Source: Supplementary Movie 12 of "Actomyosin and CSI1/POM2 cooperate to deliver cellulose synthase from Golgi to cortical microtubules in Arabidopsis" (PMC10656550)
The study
The authors use live-cell imaging, mutants and inhibitors in Arabidopsis seedlings to study how cellulose synthase complexes leave the Golgi, and what the cytoskeleton and the linker protein CSI1 (also called POM2) do in this.

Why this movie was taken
It is one of a set imaging a Golgi marker together with CSI1, a protein known to bind both cellulose synthases and microtubules. Unstressed epidermal cells near the base of 4-day-old dark-grown hypocotyls express GFP-STL2 (green; a Golgi protein, seen mainly as ring-shaped Golgi bodies) and mCherry-CSI1 (magenta, labelled mch-CSI1). Neither microtubules nor actin are labelled. Single merged panel, high-speed confocal, 60x objective. In the matching figure, arrows mark the Golgi; a yellow arrow is drawn here. The printed clock runs from 0 to 46 s over 24 frames, about 2 s apart. Scale bar 3 µm.

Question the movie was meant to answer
How do the shape and position of the marked Golgi body change over time, and where is any CSI1 signal relative to it?

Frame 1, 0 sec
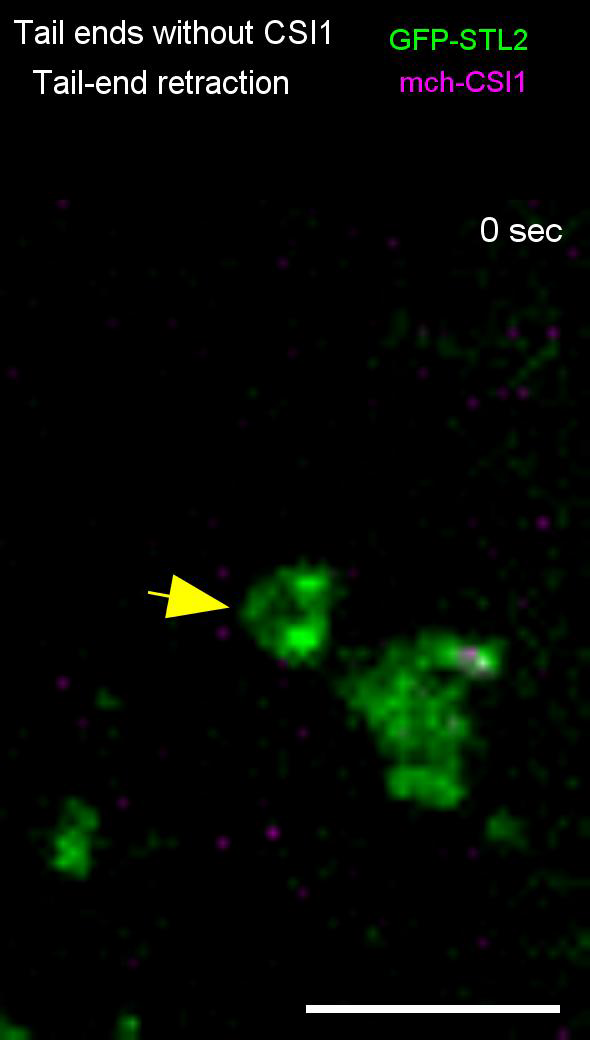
In the epidermal cells of a dark-grown hypocotyl, Golgi bodies assemble cellulose synthase complexes and supply them to the plasma membrane, where the complexes make the cellulose that reinforces the elongating wall. STL2 (STELLO2) is a Golgi protein known from other work to promote complex assembly, so GFP-STL2 marks the organelles where this happens. Plant Golgi bodies generally travel on actin with myosin motors and can pause near cortical microtubules. CSI1 couples cellulose synthase complexes to microtubules, so it could also tether Golgi membrane or a compartment leaving it. The movie tests this by following a Golgi body's shape alongside CSI1; its caption announces a tail that lacks CSI1 and retracts, which has yet to be seen.

At the start, the arrowed Golgi body is compact, roughly 1 µm across, with STL2 in a ring around a dimmer centre, probably a cisterna seen face-on with STL2 concentrated toward its rim. Two stronger patches show that STL2 is uneven around the ring. It has no evident tail and no CSI1 above scattered, noise-like specks. The larger neighbouring STL2 mass, possibly several clustered Golgi bodies, carries a distinct CSI1 spot at one projecting corner, so CSI1 is detectable here. With neither cytoskeleton labelled, attachment of either body remains unknown.

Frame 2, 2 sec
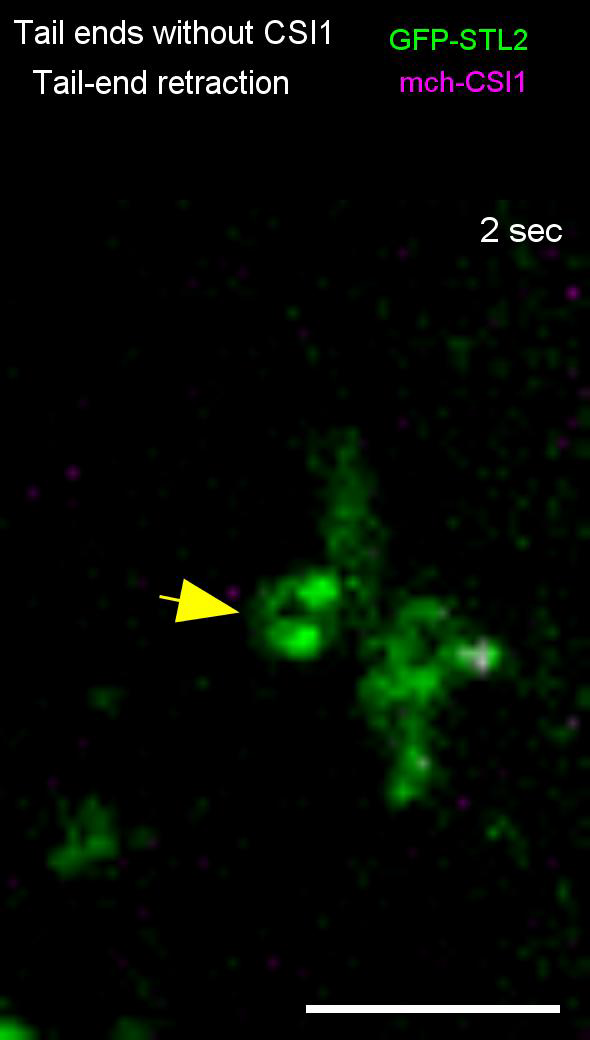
Golgi membrane beside the arrowed body is redistributing quickly while that body barely moves. A faint STL2 band a little over 2 µm long now runs from the gap between the arrowed body and the larger mass, past the arrowed ring, and the mass itself has opened up and narrowed at its far end. This fits one Golgi body leaving a cluster, or membrane being drawn out, at about 1 µm/s or more. In other plant cells that speed is typical of myosin on actin, so actomyosin is a likely but unseen driver. A body passing through or coming into focus could look similar, and fast movement during exposure could stretch its shape.

The arrowed Golgi body shifts only about 0.1 µm and keeps its ring and two STL2-rich patches. The band comes close to it, but continuity is unclear, so this is not yet evidence of its tail. The CSI1 spot stays almost in place on the neighbour's projection as the rest rearranges, which is compatible with local tethering. The band has no clear CSI1.

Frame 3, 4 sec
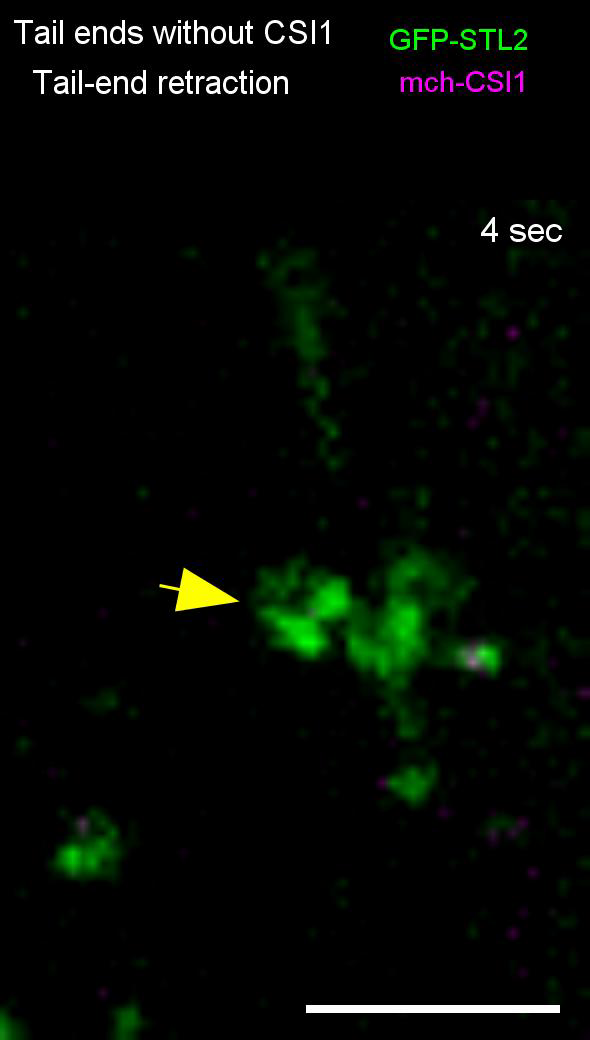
The STL2 band has left the cluster as a separate travelling body, so it was not the arrowed Golgi body's tail. Both its ends advanced about 2 µm in 2 s, clearing the arrowed body. At roughly 1 µm/s, this strengthens the case for myosin-driven transport on actin. A broader front with a thin strand behind suggests trailing Golgi membrane, though movement during exposure could exaggerate it. No CSI1 clearly travels with it.

The arrowed body stays put but reshapes: its two STL2-rich patches come closer and the dim centre narrows, perhaps because the cisterna tilts or deforms. It still has no distinct tail, and a faint CSI1 speck between the patches is no stronger than noise.

In the neighbouring mass, membrane pulls back from two projections whose tips hardly move. The link to the CSI1-bearing tip thins, which fits anchoring there, but the other tip also holds position, with a gap behind it and no steady CSI1. Staying in place therefore does not by itself demonstrate CSI1 tethering.

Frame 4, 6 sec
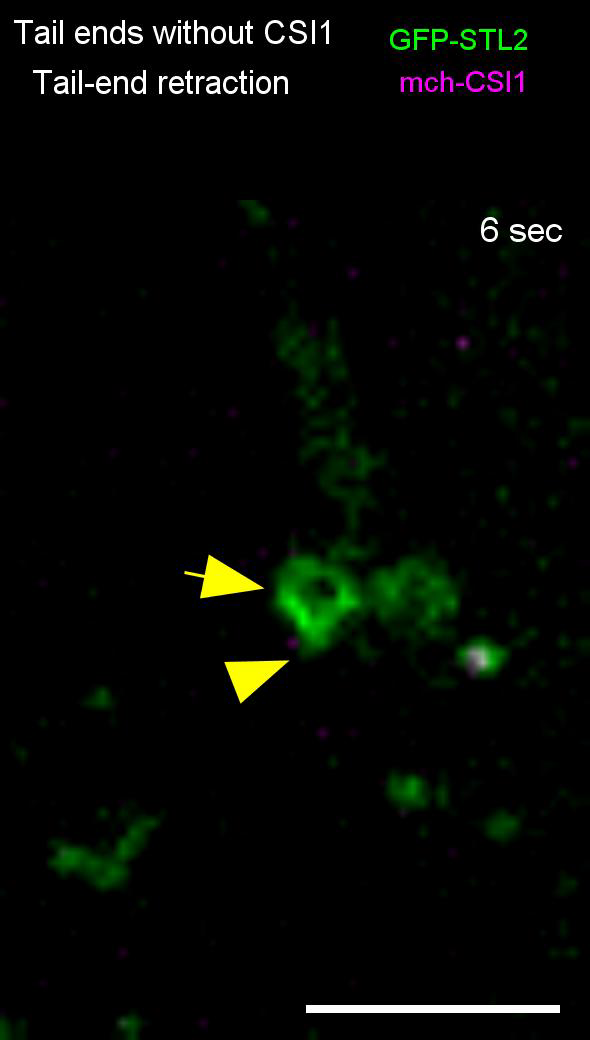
The arrowed Golgi body is now drawing out a short tail. Its ring reopens around a clear centre and tapers on one side into a blunt point reaching roughly 0.4 µm beyond it, newly marked by the arrowhead. The ring shifts about 0.2-0.3 µm away while the tip stays near where the lower STL2-rich patch lay, so the body is probably pulling membrane out from a held point rather than pushing out a protrusion. A tilting cisterna could contribute. One CSI1 speck lies beside the tip, but it is no stronger than the isolated specks and needs to persist to count.

The neighbouring body rounds up and dims, and its links to both projections are no longer visible. The CSI1-bearing tip remains in place as a separate STL2 punctum, strengthening the case for independent anchoring, but so does the other tip, without clear CSI1. Another faint STL2 band now stretches away from the cluster, either a second departing body or the earlier one moving back.

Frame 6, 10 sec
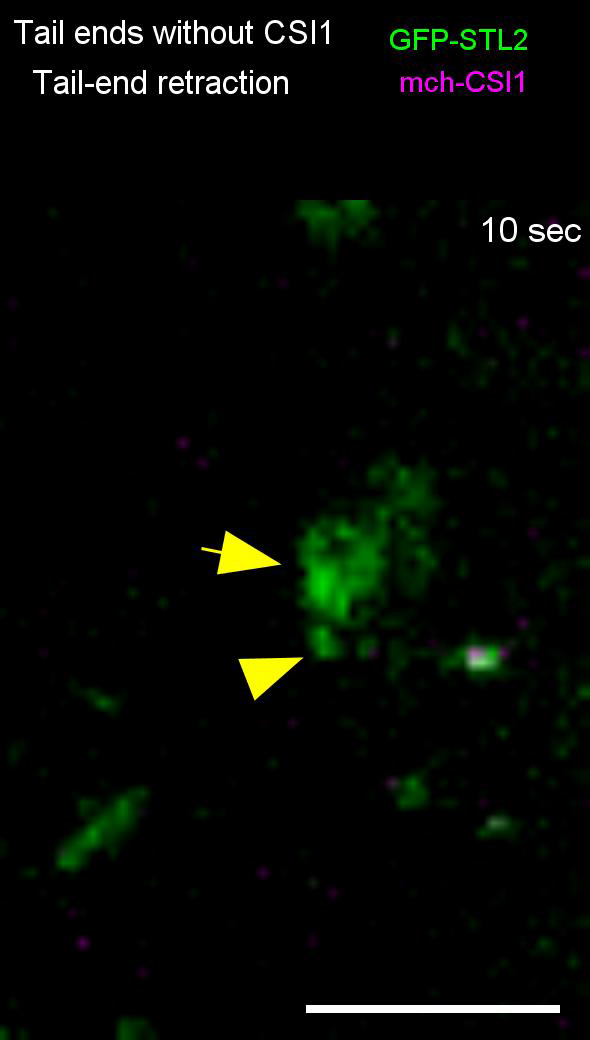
The arrowed Golgi body is moving away from its tail tip faster than the tip follows, stretching the membrane between them. By 8 s the ring has changed little, keeping its blunt point. Most of the change comes in the next 2 s, when the body moves about 0.3 µm and the tip only about 0.1 µm. The tip is now an STL2 bead behind a dim gap, either still joined by a neck too thin or STL2-poor to detect, or severed. The nearly stationary tip supports pulling against a holding point over simple tilting, perhaps with actomyosin drawing the body away. The earlier CSI1 speck beside the tip has not persisted and no CSI1 marks the bead, so any hold there probably does not require detectable CSI1.

The neighbouring Golgi body has left its site within 2 s; faint STL2 beside the arrowed body could be that body or the returning band. The STL2 punctum with CSI1 stays in place, further evidence that it is held independently of the Golgi body.

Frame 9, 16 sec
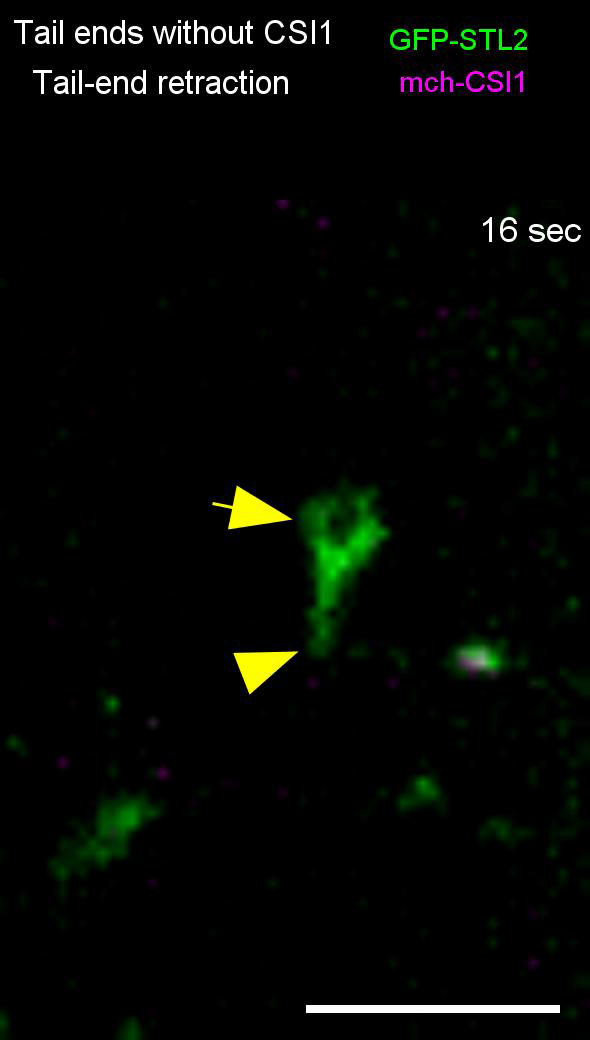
The Golgi body is being stretched between a moving ring and a tail end that stays put. By 12 s continuous STL2 joins ring to tip, so the gap at 10 s was probably a thin or STL2-poor neck rather than a break, although rejoining within 2 s cannot be excluded. The ring then moves on slowly, with its clearest step, about 0.3 µm, between 14 and 16 s, while the tip stays within about 0.1 µm. The tail now measures roughly 1 µm.

The cisterna becomes funnel-shaped, with strong STL2 where ring meets tail, as expected if membrane is drawn out under tension. Actomyosin probably pulls the body, but the holding structure is unseen. CSI1 specks near the tip do not persist, so the tail is held without detectable CSI1.

The faint neighbouring STL2 has departed without dragging this body along. The punctum with CSI1 remains in place, its CSI1 signal fluctuating, while a nearby STL2 punctum without steady CSI1 also stays.

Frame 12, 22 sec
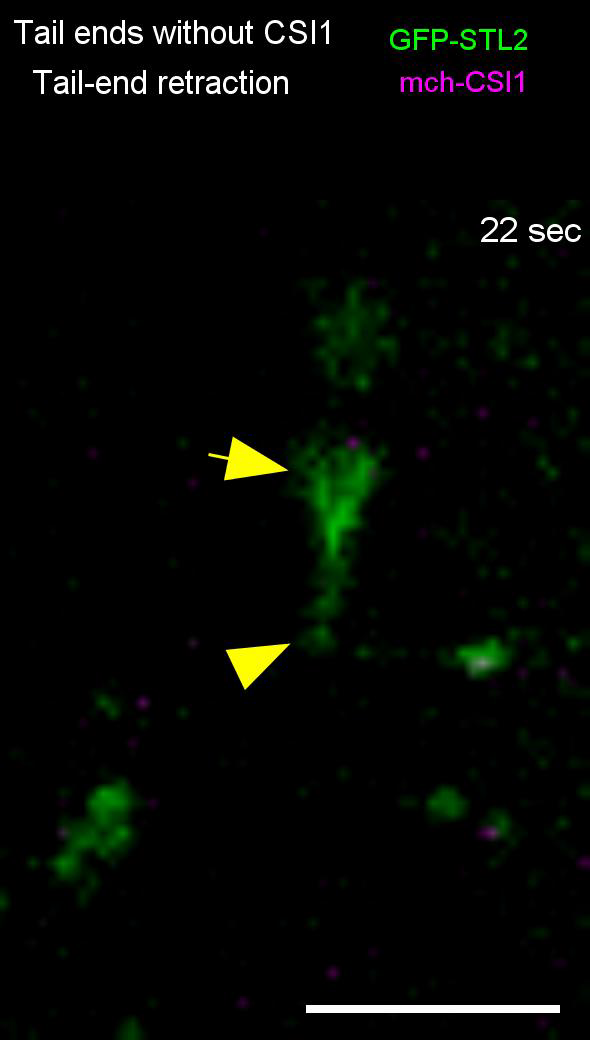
The Golgi body is pulling its tail out further, and the pull speeds up: the body barely advances by 18 s, then moves roughly 0.2 µm by 20 s and another 0.3-0.4 µm by 22 s. The tail end stays within about 0.1 µm, so the whole structure lengthens from about 2.0 to 2.4 µm. STL2 in the tail dims and becomes patchy, leaving a small bead at the tip, as expected if limited membrane is stretched into a thinner tubule. The ring opens into a V converging on the tail, probably because tension distorts the cisterna, though tilting could add to this.

Faint STL2 now forms a broken, straight row from near the tail end toward the CSI1-bearing punctum, about 2 µm away. It could be a thin membrane strand or small STL2 compartments along one cortical track, perhaps a microtubule. Either would suggest that tail end and punctum share a support, though none is labelled. A CSI1 speck lies on this row at 18 s and another on the body at 20 s, but neither persists, so the hold still lacks detectable CSI1.

The CSI1-bearing punctum stays fixed, whereas its STL2 neighbour without steady CSI1 drifts about 0.3 µm, modestly favouring CSI1-linked anchoring there. Faint STL2 appears ahead of the body at 22 s, probably another Golgi body arriving or entering focus.

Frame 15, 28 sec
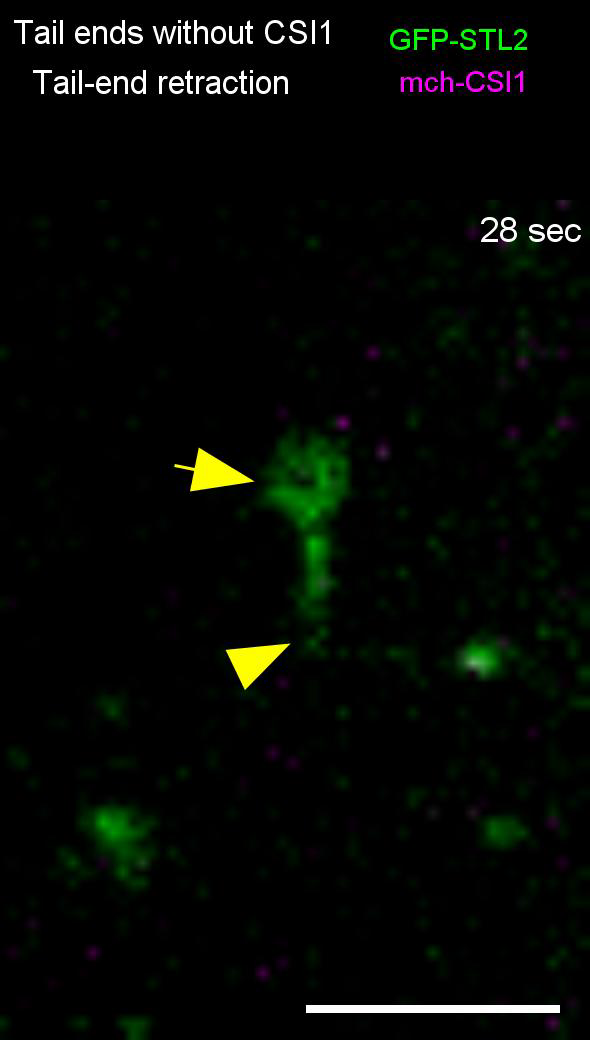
The Golgi body has stopped gaining ground and now swings about its held tail end. It slips back about 0.1-0.2 µm toward the tip by 24 s, recovers by 26 s, then moves sideways about 0.3 µm by 28 s. The tip stays nearly fixed and the tail swings into line, as expected of a tethered body whose pull changes direction. Overall length stays near 2.5 µm, so pull and hold are probably close to balanced.

STL2 concentrates in the upper tail by 26 s; by 28 s the cisterna has a rounder ring, joined by a narrow neck to a thin tail. Membrane has probably relaxed into a distinct body and tubule, though tilting could contribute. The tail's end has faded to faint specks, through thinning or the start of withdrawal; retraction is not yet clear. CSI1 specks on body and tail do not persist.

The drifting STL2 punctum without steady CSI1 disappears by 26 s, so it has left its site or the focal plane. The CSI1-bearing punctum stays put, which strengthens the link between CSI1 and lasting attachment. A fainter STL2 punctum about 2 µm beyond it also stays, with only passing CSI1. The faint STL2 row between tail end and CSI1-bearing punctum persists. The STL2 body ahead is gone by 24 s without taking this one along.

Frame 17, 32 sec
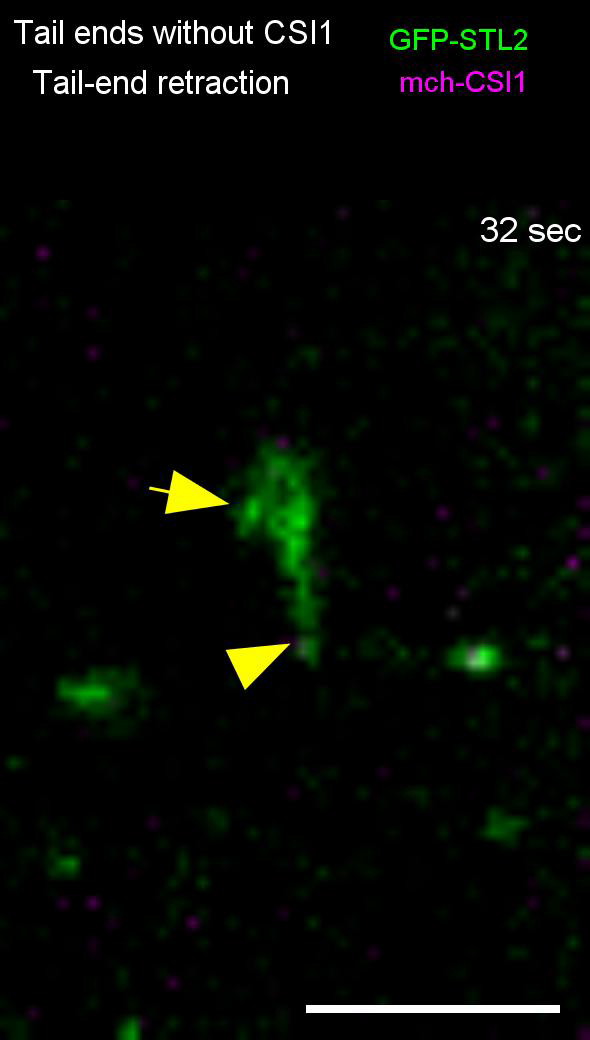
The Golgi body remains tethered and keeps pivoting about its tail end, now giving back some ground. It swings sideways about 0.3 µm by 30 s, then slips roughly 0.2 µm toward the tip by 32 s, while the tail end stays within about 0.15 µm. This fits a pull that changes direction and then weakens against a persistent hold.

STL2 is continuous to the tail end again by 30 s, so its fading at 28 s was probably thinning or a dip in signal, not the start of withdrawal. By 32 s the neck broadens into a taper and the ring becomes lopsided with a side lobe, perhaps as cisternal membrane feeds back into the tail or the cisterna tilts.

A weak CSI1 speck overlaps the tip at 32 s, but mid-tail and neck specks at 30 s did not last, so CSI1 recruitment is not established. The CSI1-bearing punctum stays fixed. Another Golgi body probably travels about 1.5 µm between 30 and 32 s, so transport continues nearby.

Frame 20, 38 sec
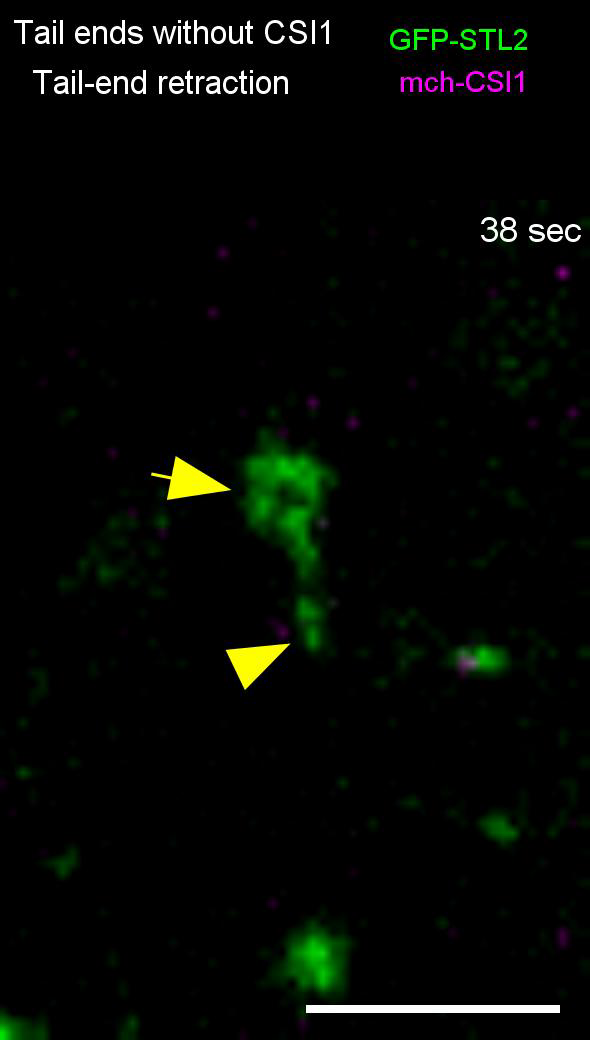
The Golgi body stays tethered and recovers a compact cisterna, while its tail thins but does not yet clearly retract. By 34 s the side lobe has merged into a rounder STL2 ring with a clear centre, joined to a bowed tail. The bow suggests the tail is under less tension, probably because the pull has eased. The ring then keeps its position to within 0.2 µm up to 38 s. STL2 ends about 0.2 µm nearer the body by 34 s but comes no closer afterward, so this could be slight withdrawal or a dip in signal at the tip.

By 38 s STL2 has nearly vanished from a short mid-tail stretch, isolating an elongated bead at the end. As the similar gap at 10 s closed, this is probably a thin neck, though scission is possible.

The CSI1 speck at the tip is gone by 36 s, and one at 38 s lies beside the tail, so stable recruitment still lacks support. The faint STL2 row toward the CSI1-bearing punctum remains, weaker by 38 s, and the punctum itself stays fixed with fluctuating CSI1, now at one edge. Another Golgi body moves into view at 38 s, so motility persists nearby.

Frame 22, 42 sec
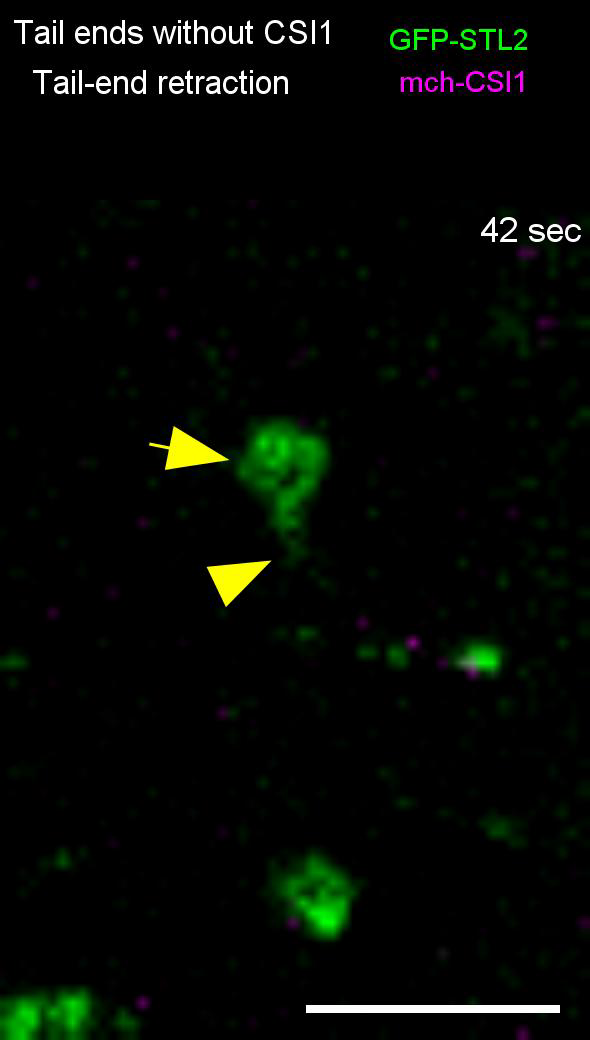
The Golgi body has lost its hold at the tail end and is now taking the tail back. The tip, nearly fixed for over half a minute, moves about 0.3 µm toward the ring by 40 s and roughly 0.8 µm more by 42 s, while the ring itself advances about 0.3 µm, mostly in the second step. The whole structure shortens from about 2.4 to 1.6 µm. Tip and body moving the same way, with the tip faster, suggests release: membrane tension probably draws the tubule in while the pull, presumably actomyosin, carries the freed body onward.

At 40 s the tail is dim and separated from the round ring by an STL2-poor gap; by 42 s STL2 fills a short, broad-based taper, as if membrane is returning to the cisterna. However, tail STL2 falls to less than half by 40 s without the ring brightening, so not all of it is accounted for. Part of the end could have been severed, since a faint STL2 speck remains near the old tip, or part could have left focus.

A faint CSI1 speck on the tail at 40 s does not persist, and the retracting tip has none. The CSI1-bearing punctum stays fixed, a contrast that fits CSI1-linked anchoring but does not prove it. At 42 s STL2 specks still lie on the row toward it, so they did not withdraw with the tip.

